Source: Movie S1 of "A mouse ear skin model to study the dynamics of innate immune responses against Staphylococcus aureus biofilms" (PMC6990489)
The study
The authors inject planktonic or biofilm S. aureus, or culture medium alone, into the ear dermis of living, anaesthetised LysM-EGFP transgenic mice, and film innate immune cells in the skin by intravital spinning disk confocal microscopy.

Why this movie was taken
It is the control without bacteria. The ear received 3.8 µL of sterile Trypticase Soja (TS) culture medium through a 34-gauge needle. Green is EGFP, which marks phagocytic cells (in particular neutrophils and monocytes/macrophages). Magenta is the red channel used for mCherry bacteria in the other movies; none were injected here, and the paper states that mouse hairs are autofluorescent in this channel. Single panel; each frame is an average projection of a z-stack, 41.76 s apart, 29 frames. The printed clock (hours:minutes after injection) runs from 04:00 to 04:19. Scale bar 100 µm.

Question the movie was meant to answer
How do the EGFP-positive cells in the ear skin behave, in number, position and movement, after an injection of medium alone?

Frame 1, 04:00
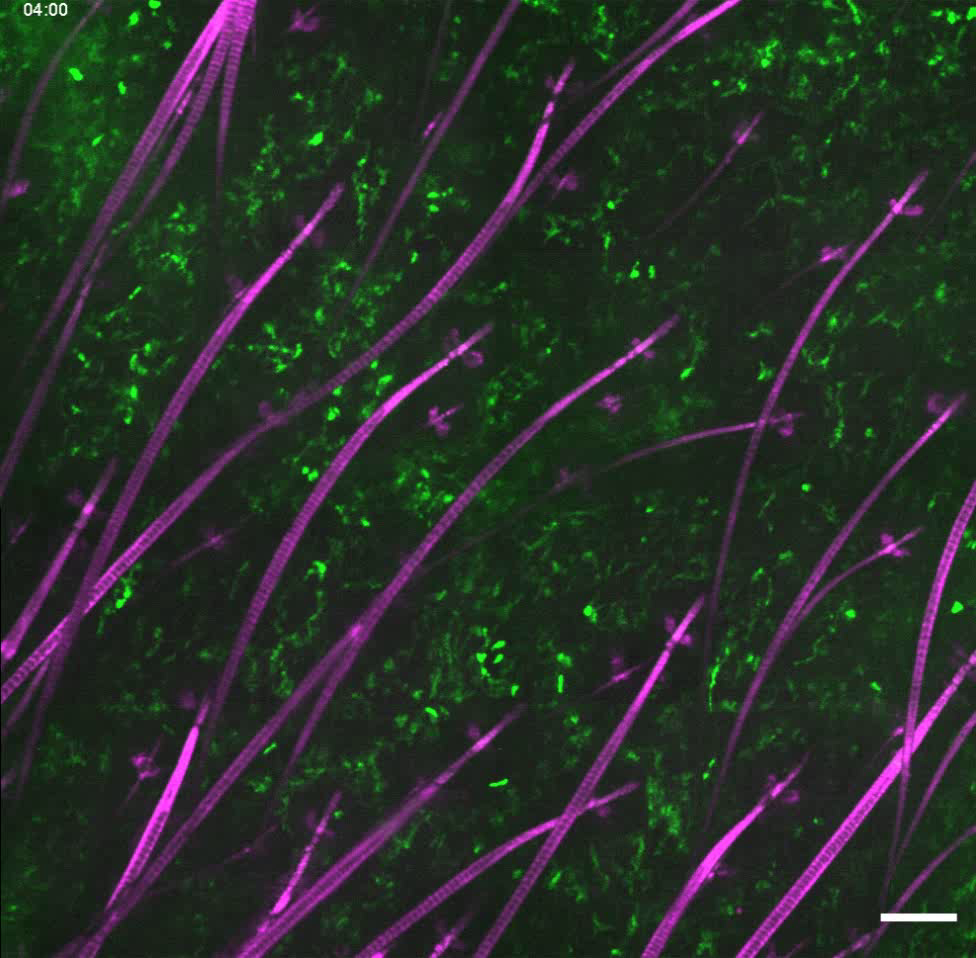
The ear dermis here is a thin connective tissue crossed by blood vessels and pierced by hair follicles, patrolled by phagocytes in which the lysozyme M promoter drives EGFP. In LysM-EGFP mice, neutrophils are usually brightest, while monocytes and macrophages are dimmer. Resident macrophages hold territories and sample the matrix through processes; neutrophils circulate and leave vessels when damaged or infected tissue releases chemoattractants. Injecting sterile medium delivers a needle wound, fluid pressure and foreign nutrients without bacteria, so the movie probes how much recruitment the procedure alone provokes.

Four hours on, the skin holds a sparse, scattered phagocyte population with no dense infiltrate. Two forms are visible: small, compact, very bright cells, alone or in small groups, probably neutrophils, and many dimmer, irregular or branched cells in patches and strings, probably macrophages and monocytes. Some strings may follow vessels or follicles, but neither is labelled. A diffuse EGFP haze in one corner could be out-of-focus cells or tissue background. The banded hair shafts, with paired lobes near their bases that are probably sebaceous glands, are autofluorescent and not bacteria. One frame cannot show whether the bright cells are recently recruited or migrating; their movement over the coming minutes will test that.

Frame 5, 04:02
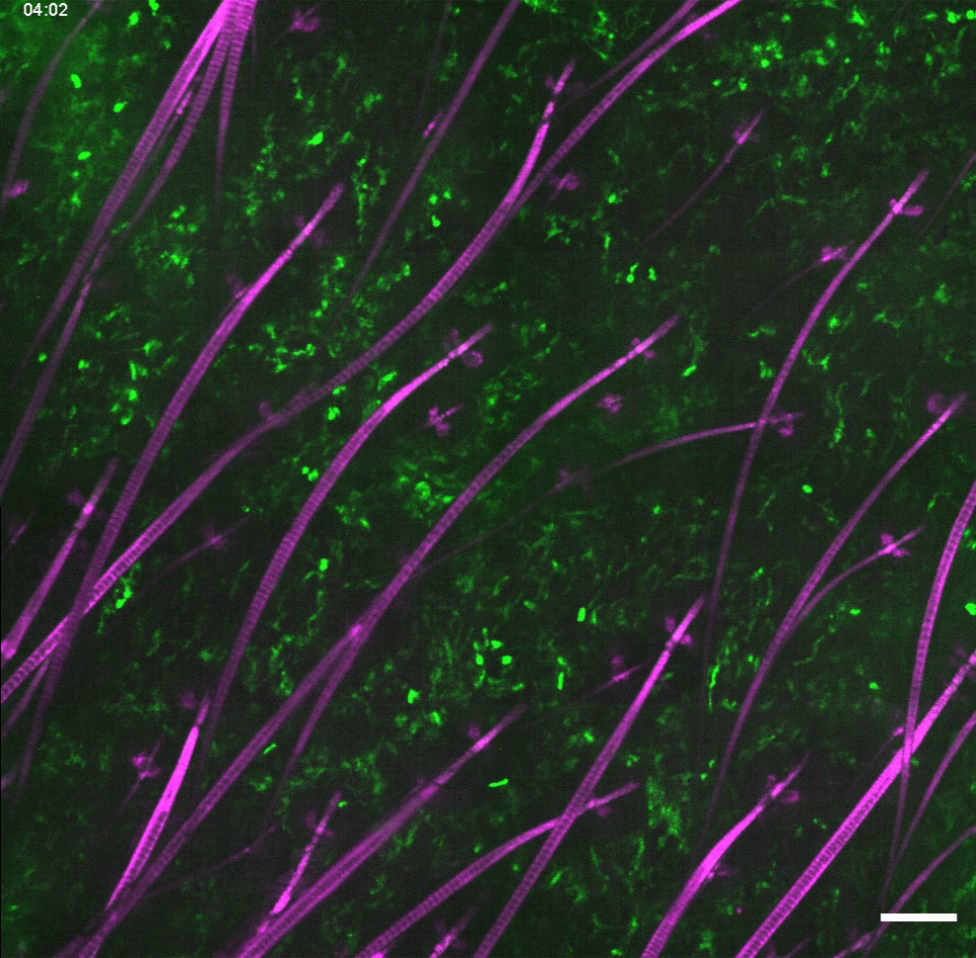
A minority of the bright, compact phagocytes are crawling through the dermis, while most of the population holds position: of about 86 bright bodies that can be followed, six shift by more than a cell diameter. Beside the bundled hairs, two such cells each shift by roughly 25 µm in under three minutes against neighbours that stay in place. That is about 9 µm/min, within the range reported for neutrophils moving through tissue, and too slow for cells carried freely in flowing blood. Another near the opposite edge of the field covers about 19 µm. Five of the six head broadly the same way and the sixth cuts across them. A weak shared cue or the grain of the tissue could align them, but six cells over three minutes are too few to tell, and no cluster grows; they are probably patrolling or responding to weak local cues left by the needle.

The branched, dimmer cells and strings keep their layout, supporting resident macrophages as their likely identity. Some bright cells, including an elongated one, also stay put, so brightness alone does not identify a migrating neutrophil. A few cells appear or vanish between hairs, possibly by changing depth, so this is not evidence of new recruitment.

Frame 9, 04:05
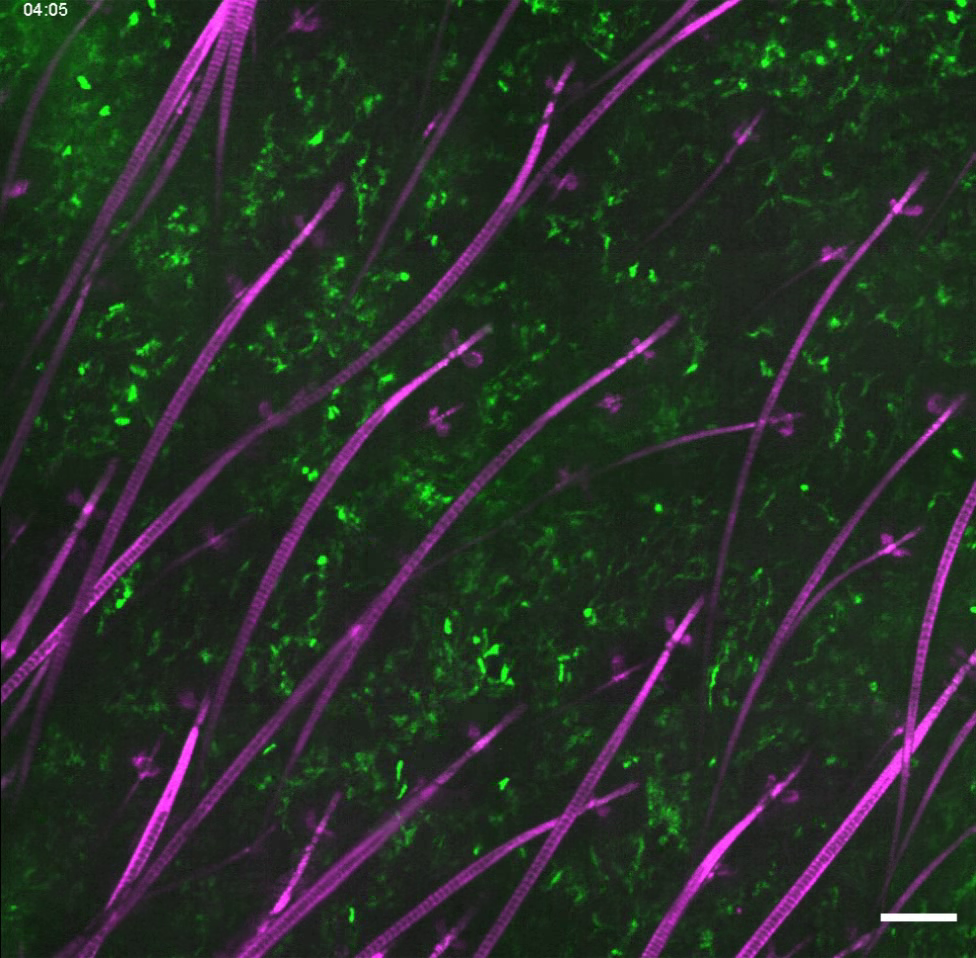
The motile phagocytes are reshaping as well as moving, as cells do when actin pushes a front forward and myosin contracts the rear. A pair beside a lower hair shaft stays near its starting place until about 04:04, then two elongated cells turn up farther along at 04:05. If these are the same two, the last step took them some 60–70 µm in 42 s, near 90 µm/min, against 6–11 µm/min for the other motile cells tracked here. That is too fast for crawling in matrix, so they were probably carried within a vessel, or are different cells coming into view. The elongated cell that stayed put earlier shortens from about 27 to 17 µm without travelling, so it is mechanically active though anchored.

Several bright cells around a rounded, EGFP-poor space, perhaps a follicle or gland, stretch and shift along its edge. One more appears nearby, from another depth or a vessel. This local activity does not become a growing swarm, and the branched cells largely keep their places, consistent with resident macrophages. Sterile injection still shows mobile phagocytes without clear mass recruitment.

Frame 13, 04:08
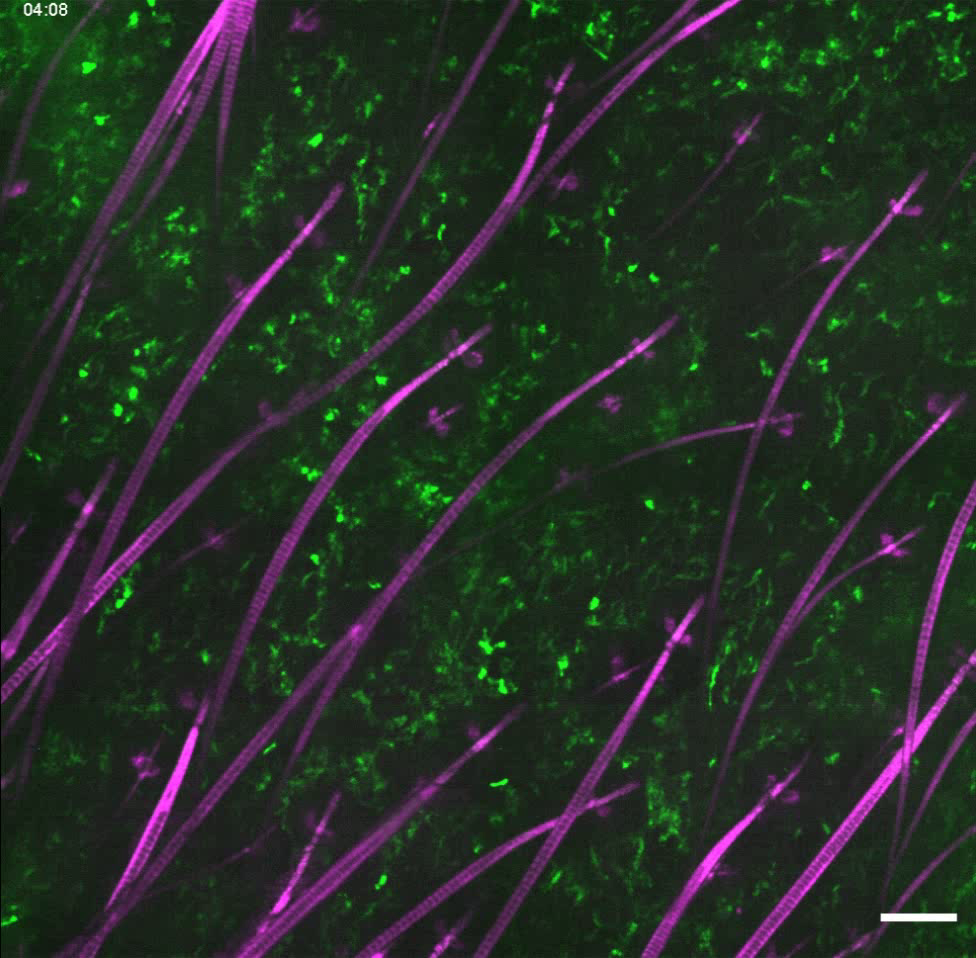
A small amount of local convergence is now visible, but it does not grow into a swarm. A bright phagocyte beside the EGFP-poor space crawls into the group along its edge, stretching out as it goes. It covers roughly 55 µm in under three minutes, or about 20 µm/min, which is brisk but plausible for a neutrophil. The group then draws into fewer, rounder clumps instead of expanding, and the neighbouring elongated pair becomes one compact spot, through overlap, rounding up or a change in depth.

Such shape changes fit the cycles of protrusion and contraction already described. A weak local attractant or a shared route along a follicle or vessel could bring these cells together. In neutrophil swarms elsewhere, arriving cells release LTB4 and recruit many more, an amplification not evident here.

Other bright cells barely move, some only changing shape, and the branched cells keep their positions. The few that appear or vanish do not raise overall numbers noticeably.

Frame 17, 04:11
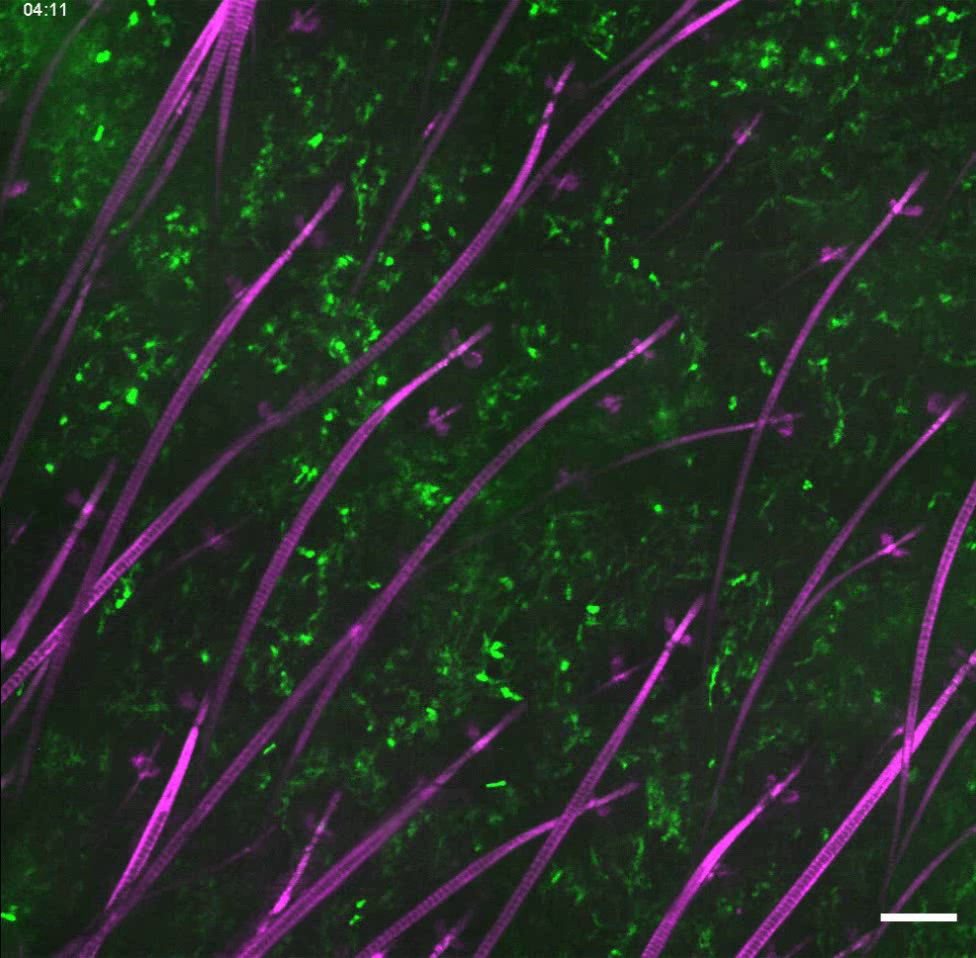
The main change is a small local accumulation beside a central hair shaft, while the motile phagocytes elsewhere keep cycling through shapes. A bright compact cell appears next to the shaft by about 04:09 and enlarges almost in place, and others brighten close by, so the EGFP-bright area of this patch roughly doubles to triples by 04:11. Brightening without an approach path fits cells rising from another depth or leaving an unlabelled vessel, or dimmer cells already there rounding up; no entry is visible. Over the whole field the number of bright bodies does not rise, so this is a focus and not a general influx.

The group along the EGFP-poor space does not grow. One member bends into a curve and another stretches outward, so the earlier rounding was a passing phase of the protrusion–contraction cycle, and there is still no sign of swarm amplification. Near the lower hairs, a bright cell shifts about 42 µm (15 µm/min), again in the neutrophil range, whereas a rod-shaped cell nearby stays almost fixed. The branched cells hold their territories, so individual motility continues without tissue-wide accumulation.

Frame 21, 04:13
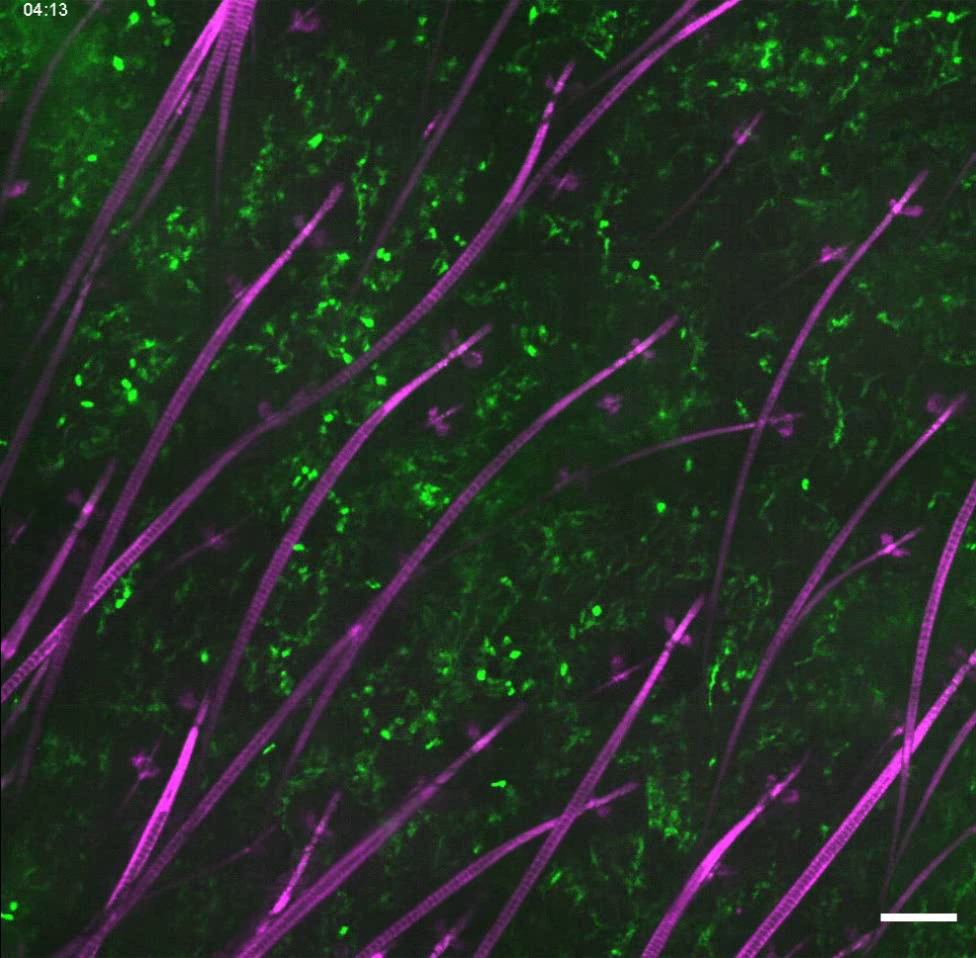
The motile phagocytes are rearranging locally, with no swarm forming. Around the EGFP-poor space, the curved and stretched cells give way by about 04:13 to several smaller, compact cells spread along the rim and just outside it. Field-wide, separate bright bodies rise from about 104 to 120 while the total EGFP-bright area barely changes, which fits clusters coming apart better than an influx. Either way, the cells spread out rather than pack inward as in a swarm.

The focus beside the central hair shaft holds but hardly grows. The bright cell near the shaft is the one already there at 04:11, now edging about 17 µm away from it. A nearby phagocyte stretches and rounds up again within about two minutes with almost no net travel, showing that protrusion and contraction can cycle without sustained migration, perhaps as local probing. Near the bundled hairs, one of the cells seen crawling at the start moves a further 34 µm or so (roughly 12 µm/min) and becomes compact, so it has kept a persistent course. The branched cells hold their territories, so any gain is local and small.

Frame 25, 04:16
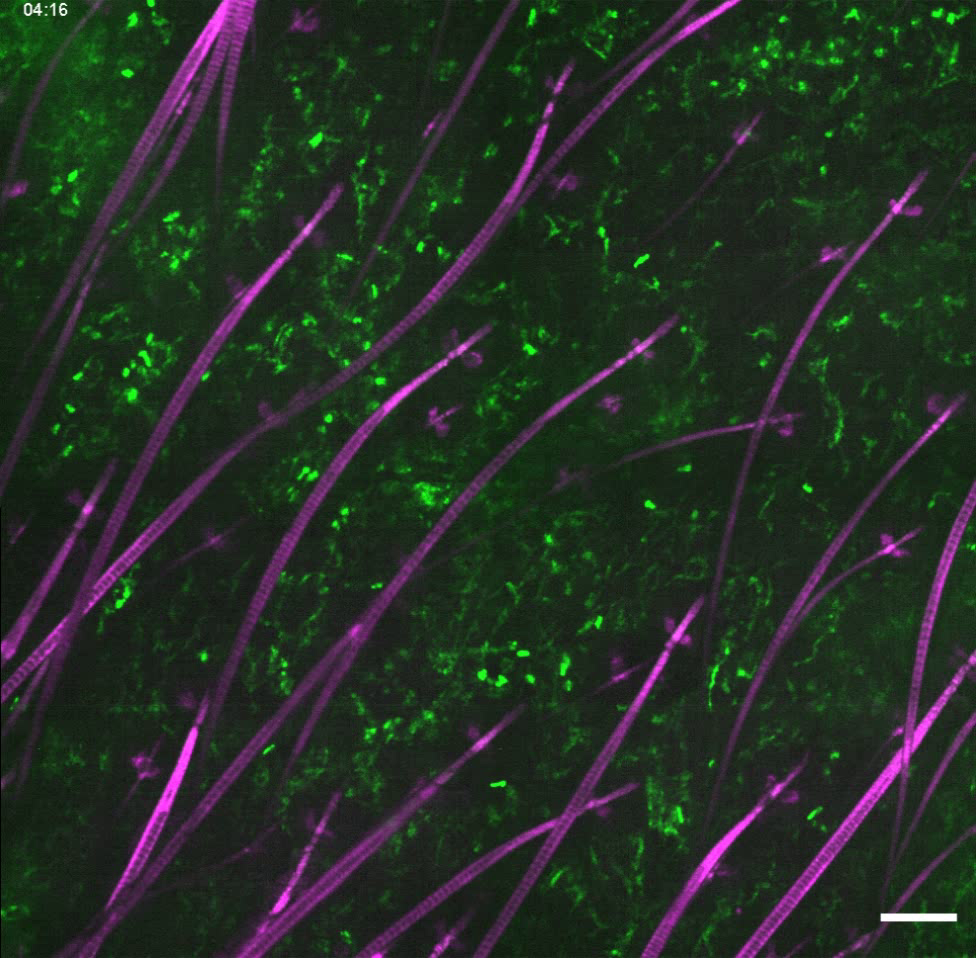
Phagocyte crawling stays local and uncoordinated, with small clusters building in one place and thinning in another. Beside the bundled hairs, the same bright cell that has been crawling since 04:00 covers another 35 µm (about 12 µm/min); by now it has gone some 134 µm on a nearly straight course, while a neighbour wandered the other way, so persistence belongs to single cells and not to the group. Near a lower hair, an elongated cell comes into view at 04:14, lingers, then crawls about 44 µm in 1.4 minutes, near 30 µm/min and fast for crawling in matrix; how it got there is unseen. A second elongated cell appears at the same time in a branched patch nearby and moves more slowly.

Left of the central hairs, a few bright cells line up next to a nearly stationary one, perhaps drawn by a weak cue. In the central patch, by contrast, the EGFP-bright area falls by almost half and several compact cells fade as a faint ring, possibly around a follicle or gland, becomes clearer; a slight focus shift could explain this as well as dispersal. Some bright rod-shaped cells stay fixed and the dim branched network keeps its layout, so neither local change amounts to tissue-wide recruitment or swarming.

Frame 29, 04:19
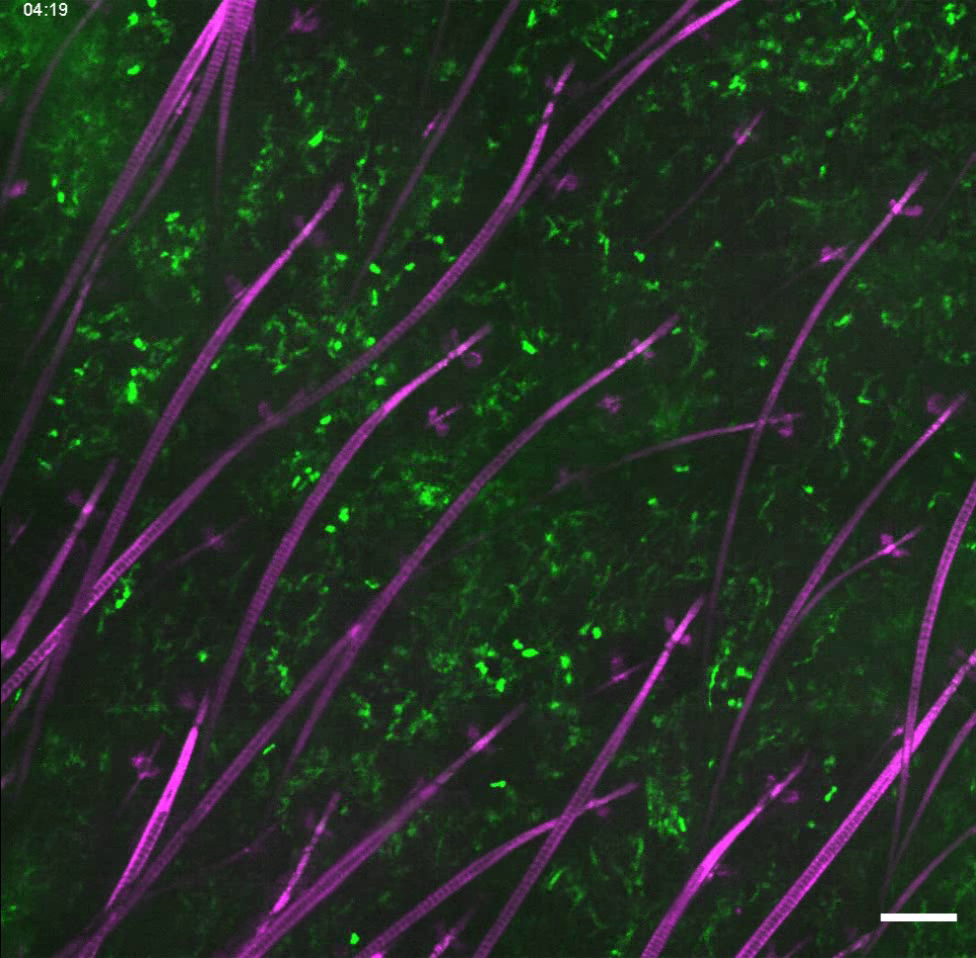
The phagocytes end the sequence as they began it, with a motile minority crawling among a largely stationary population and no swarm. Near the lower hairs, an elongated cell advances steadily by roughly 36 µm (about 13 µm/min), again in the neutrophil range, while other rod-shaped cells stay anchored. Farther up, another elongated cell rounds up with little net travel.

Left of the central hairs, several scattered bright cells draw into fewer, larger bodies, probably through contact or overlap. By contrast, the cells below the faint ring regain one or two bright neighbours by 04:18, and small gains also appear near the lower edge and beside a branched string, where two compact cells show only at 04:19. Entry is unseen, so a change of depth is as likely as exit from a vessel.

The branched network keeps its overall layout, as expected of resident macrophages, though beside the ring new branched processes come into view, by extension or a change of depth. Over these 19 minutes, bright bodies number about 108 at the start and 113 at the end, so medium alone leaves local, uncoordinated motility without obvious net recruitment; any influx before 04:00 remains untested.

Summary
The ear dermis holds two behavioural populations of lysozyme M–EGFP phagocytes. Dim, branched cells form patches and strings that keep their overall layout from 04:00 to 04:19, as expected of resident macrophages sampling their own territories, though some processes change. A minority of bright, compact cells, probably neutrophils, crawl between them: in each three-minute interval only about 6–12 of some 80–90 tracked bright bodies move by more than a cell diameter, mostly at 5–15 µm/min. One cell beside the bundled hairs keeps a nearly straight course for about 140 µm at 8 µm/min net. A cell nearing the EGFP-poor space reached about 20 µm/min, and one near a lower hair about 30 µm/min. An apparent jump near 90 µm/min at 04:05 is too fast for crawling and is probably transport in a vessel or mistaken identity.

The crawling cells alternate between elongated and rounded forms, consistent with actin-driven protrusion and myosin-driven contraction, although neither protein is labelled. Around an EGFP-poor space, a cell joined the local group by 04:08, the group loosened by 04:13, and compact cells remained there at 04:19. Small groups also formed and thinned elsewhere, notably beside a central hair shaft from 04:09. None amplified into a swarm, the LTB4-driven feedback described for neutrophils (PMC9038224), so any attractant left by the needle or medium was probably weak and local by this stage.

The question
After medium alone, EGFP-positive cells are scattered without dense infiltrate. Most stay in place: of 44 bright bodies followed for almost the whole movie, 33 end within about one cell diameter of where they began. Directions of crawling differ over the movie as a whole. Bright bodies number about 108 at 04:00 and 113 at 04:19; their total area rises by some 15% as the general EGFP background also brightens, so there is no obvious net recruitment. In the companion movies with planktonic or biofilm bacteria, the largest bright clusters are two to three times larger, although display settings may differ. The frames at 04:05, 04:11 and 04:13 show the motility and shape changes.

The movie answers the question partly. Movement and position are clear for this window, but counts are approximate, because the projection merges overlapping cells and hides entry or exit by depth. It cannot reveal recruitment before 04:00 or after 04:19, confirm cell types, or separate the needle's effect from the medium's without an uninjected ear.

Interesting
1. A rod-shaped phagocyte near the lower hairs is about 26 µm long at 04:00, 17 µm at 04:05, 26 µm at 04:11 and 19 µm at 04:13, almost without travelling. It may be wedged in a capillary or adhering while probing. The length change is clear; the cause is a guess. A vascular dye plus anti-Ly6G, filmed faster, would test this.

2. Bright cells remain around one EGFP-poor space throughout, though individuals rearrange. It could be a follicle or gland providing retention cues; in other skin studies, follicle keratinocytes produce leukocyte-attracting chemokines. Confidence is moderate for persistence, low for mechanism. Structural labelling, single-cell tracking and chemokine blockade would test it.

3. Beside a branched string, a bright cell present at 04:00 fades by about 04:08, another brightens from 04:13, and two compact cells appear only at 04:19. The string may be perivascular macrophages, reported to guide neutrophil exit from vessels in infected skin; around other inflamed venules, perivascular mast cells create exit hotspots (PMC9672103). Confidence is low, since the cells could have changed depth and the last pair is seen once. Vessel labelling, unprojected z-stacks and macrophage depletion would test it.

